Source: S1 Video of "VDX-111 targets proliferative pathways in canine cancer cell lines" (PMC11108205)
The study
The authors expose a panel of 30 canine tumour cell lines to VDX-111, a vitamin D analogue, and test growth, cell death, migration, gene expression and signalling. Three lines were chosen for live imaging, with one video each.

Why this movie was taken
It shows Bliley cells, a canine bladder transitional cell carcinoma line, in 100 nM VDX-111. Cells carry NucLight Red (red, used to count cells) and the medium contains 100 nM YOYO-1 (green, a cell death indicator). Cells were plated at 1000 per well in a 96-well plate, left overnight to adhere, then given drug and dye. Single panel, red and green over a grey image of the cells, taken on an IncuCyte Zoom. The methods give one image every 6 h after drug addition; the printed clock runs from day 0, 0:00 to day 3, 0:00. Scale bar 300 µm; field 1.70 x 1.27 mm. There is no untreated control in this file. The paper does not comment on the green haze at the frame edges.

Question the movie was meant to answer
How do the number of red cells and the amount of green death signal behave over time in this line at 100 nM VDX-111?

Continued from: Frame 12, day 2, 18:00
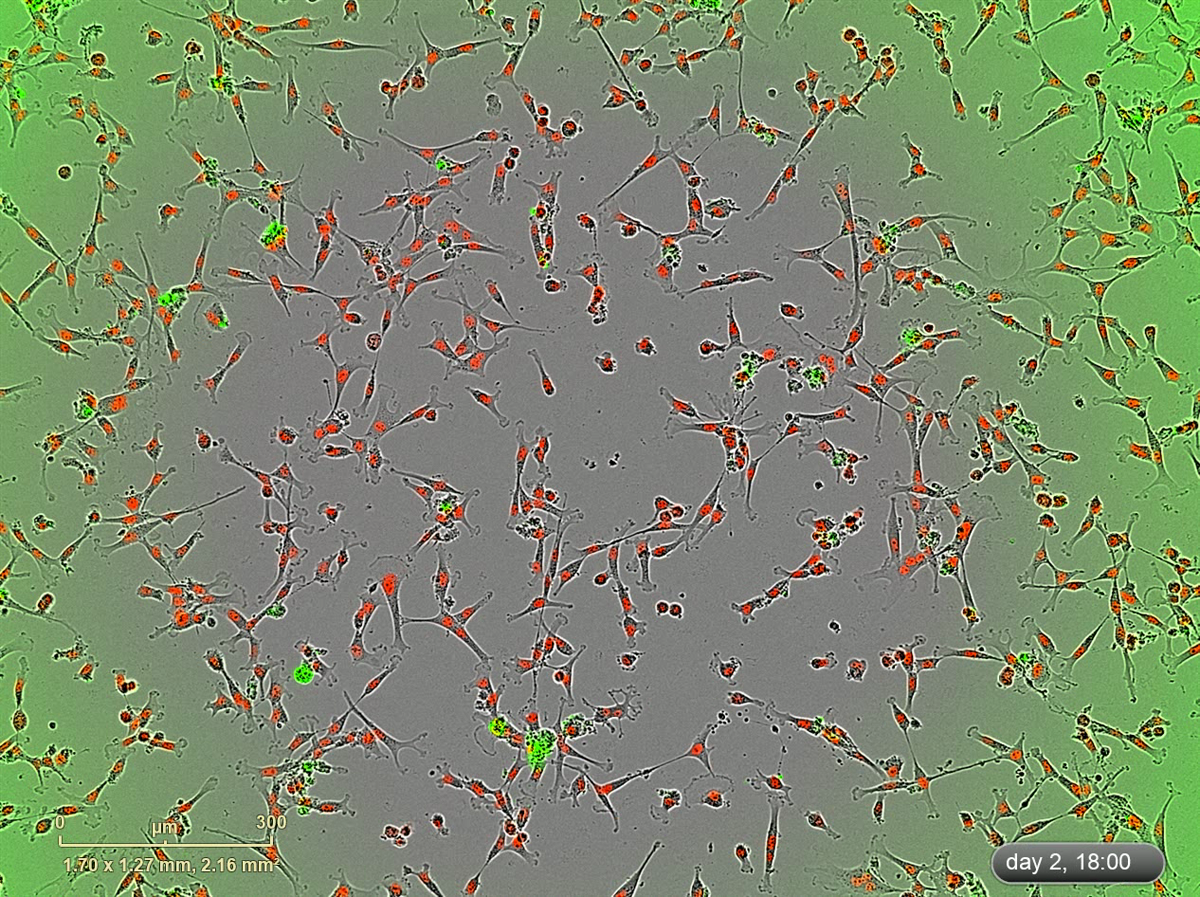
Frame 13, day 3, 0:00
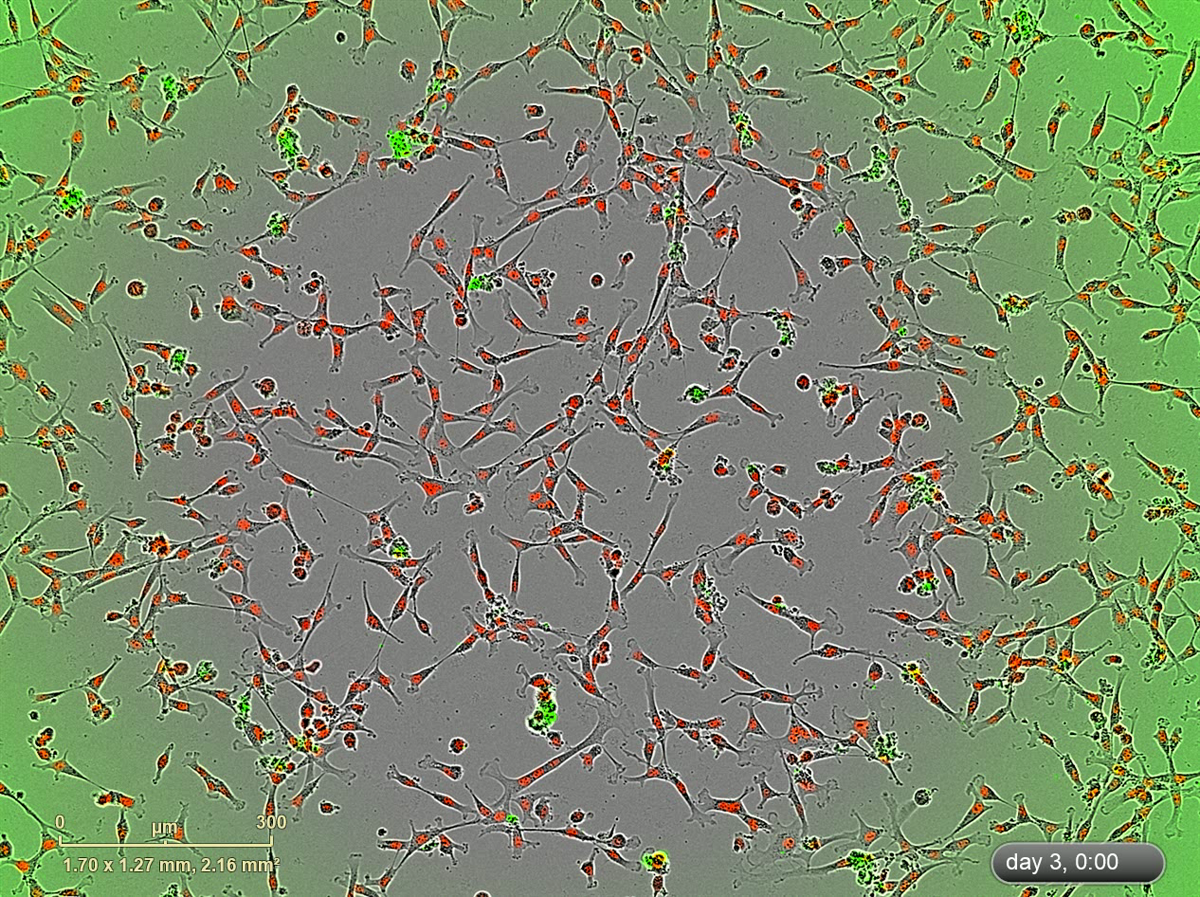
The Bliley population ends three days in 100 nM VDX-111 still growing, with NucLight-positive cells up from about 520–550 to roughly 630–680. From about 70 at the start, that is between nine- and tenfold. If division supplies the gain, it means about 3.3 doublings, averaging 22 h each, with no late plateau. Without an untreated control, a modest slowing by the drug cannot be excluded.

Spindle-shaped and branched cells now occupy much of the substrate that was open at 66 h and join into a loose network, so division and crawling both probably fill space. Rounded pairs persist, consistent with mitosis. At least one elongated, broad cell appears to hold several nuclei in a row, perhaps after failed division, though overlap is possible.

YOYO-1-positive bodies number perhaps 45–50, mostly lumpy debris beside intact cells. Their stained area grows by less than a tenth while cells increase by about a fifth, so the jump in death signal seen at 66 h is kept but does not continue. The round, leaky cell seen at 66 h is no longer evident, another sign that corpses are lost and the dye undercounts cumulative death.

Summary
Bliley cells behave here as a motile, dividing carcinoma population. They attach, spread, crawl, round up and apparently split, then respread. NucLight Red follows their number; YOYO-1 reports DNA only once membranes leak. At 0 h, about 70 nuclei are scattered and many cells are still round. By 12–18 h most are spindle-shaped or branched, and the count reaches the high 80s to about 100. It then climbs to about 145–150 at 30 h, 220–230 at 42 h, 350–370 at 54 h, 520–550 at 66 h and 630–680 at 72 h. Rounded pairs throughout fit continuing mitosis, although no division could be followed across 6-h gaps. Cells repeatedly make and break contacts, building strings, islands and finally a loose network, never a sheet. YOYO-1-positive bodies stay at roughly 15–25 from 6 to 60 h, then jump to 40–50 at 66–72 h, many of them lumpy debris beside cells with clear nuclei. VDX-111 probably acts through the vitamin D receptor, but nothing here reports that pathway.

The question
NucLight-positive cells increase nine- to tenfold over three days at 100 nM VDX-111, doubling about every 20 h after a slower first 18 h, without a plateau. YOYO-1 signal does not follow them in step. Bodies per cell fall about threefold between 6–12 h and 54–60 h, because cells multiply while early debris fades; then stained area nearly doubles between 60 and 66 h, when cells rise by a quarter, and roughly holds at 72 h. Death signal never overtakes growth. The peripheral haze, already present over empty substrate at 0 h, is background and must be excluded. The dye and counts can register heavy loss: in the paper's video of another canine line, CTAC, at the same dose, NucLight-positive cells fall by half while YOYO-1-positive bodies surge within about 12 h. Bliley cells show no such crash. The movie answers the descriptive question clearly for growth and partly for death, because debris moves, dims and clumps, and late counts are approximate. Without an untreated Bliley control, it cannot show whether VDX-111 slows growth or raises death.

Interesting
1. YOYO-1-positive clumps often sit on cells with intact nuclei (12–18 h, day 1 18:00, day 3). Live cells may bind or engulf dead fragments, as epithelial cells can elsewhere (PMC5712531), or debris may simply stick. I am confident of the association, not of uptake. Confocal imaging with membrane and acidic-compartment dyes, with and without actin inhibition, would test this.

2. Blebbed clusters with little or no YOYO-1 are present by day 1 12:00, and the brightest mass at day 2 18:00 lies where one sat 6 h earlier. They could be apoptotic fragments with sealed membranes that leak later (secondary necrosis, PMC8289853), so the dye would lag behind death, or merely vesicles and blebbing live cells. I am moderately sure that some are apoptotic. Caspase-3/7 and annexin V reporters, imaged every 10–15 minutes, would separate these.

3. Some cells are broad and hold two or more nuclei: one binucleate cell at 6–12 h, others at day 1 18:00 and day 3. The early one makes a drug cause unlikely for that cell. Four of five other canine urothelial carcinoma lines studied had more than 100 chromosomes (PMC4579363), so existing polyploidy is plausible; failed cytokinesis, fusion or overlap are also possible. Membrane labelling, DNA-content measurement and lineage tracking in treated and untreated wells would decide.

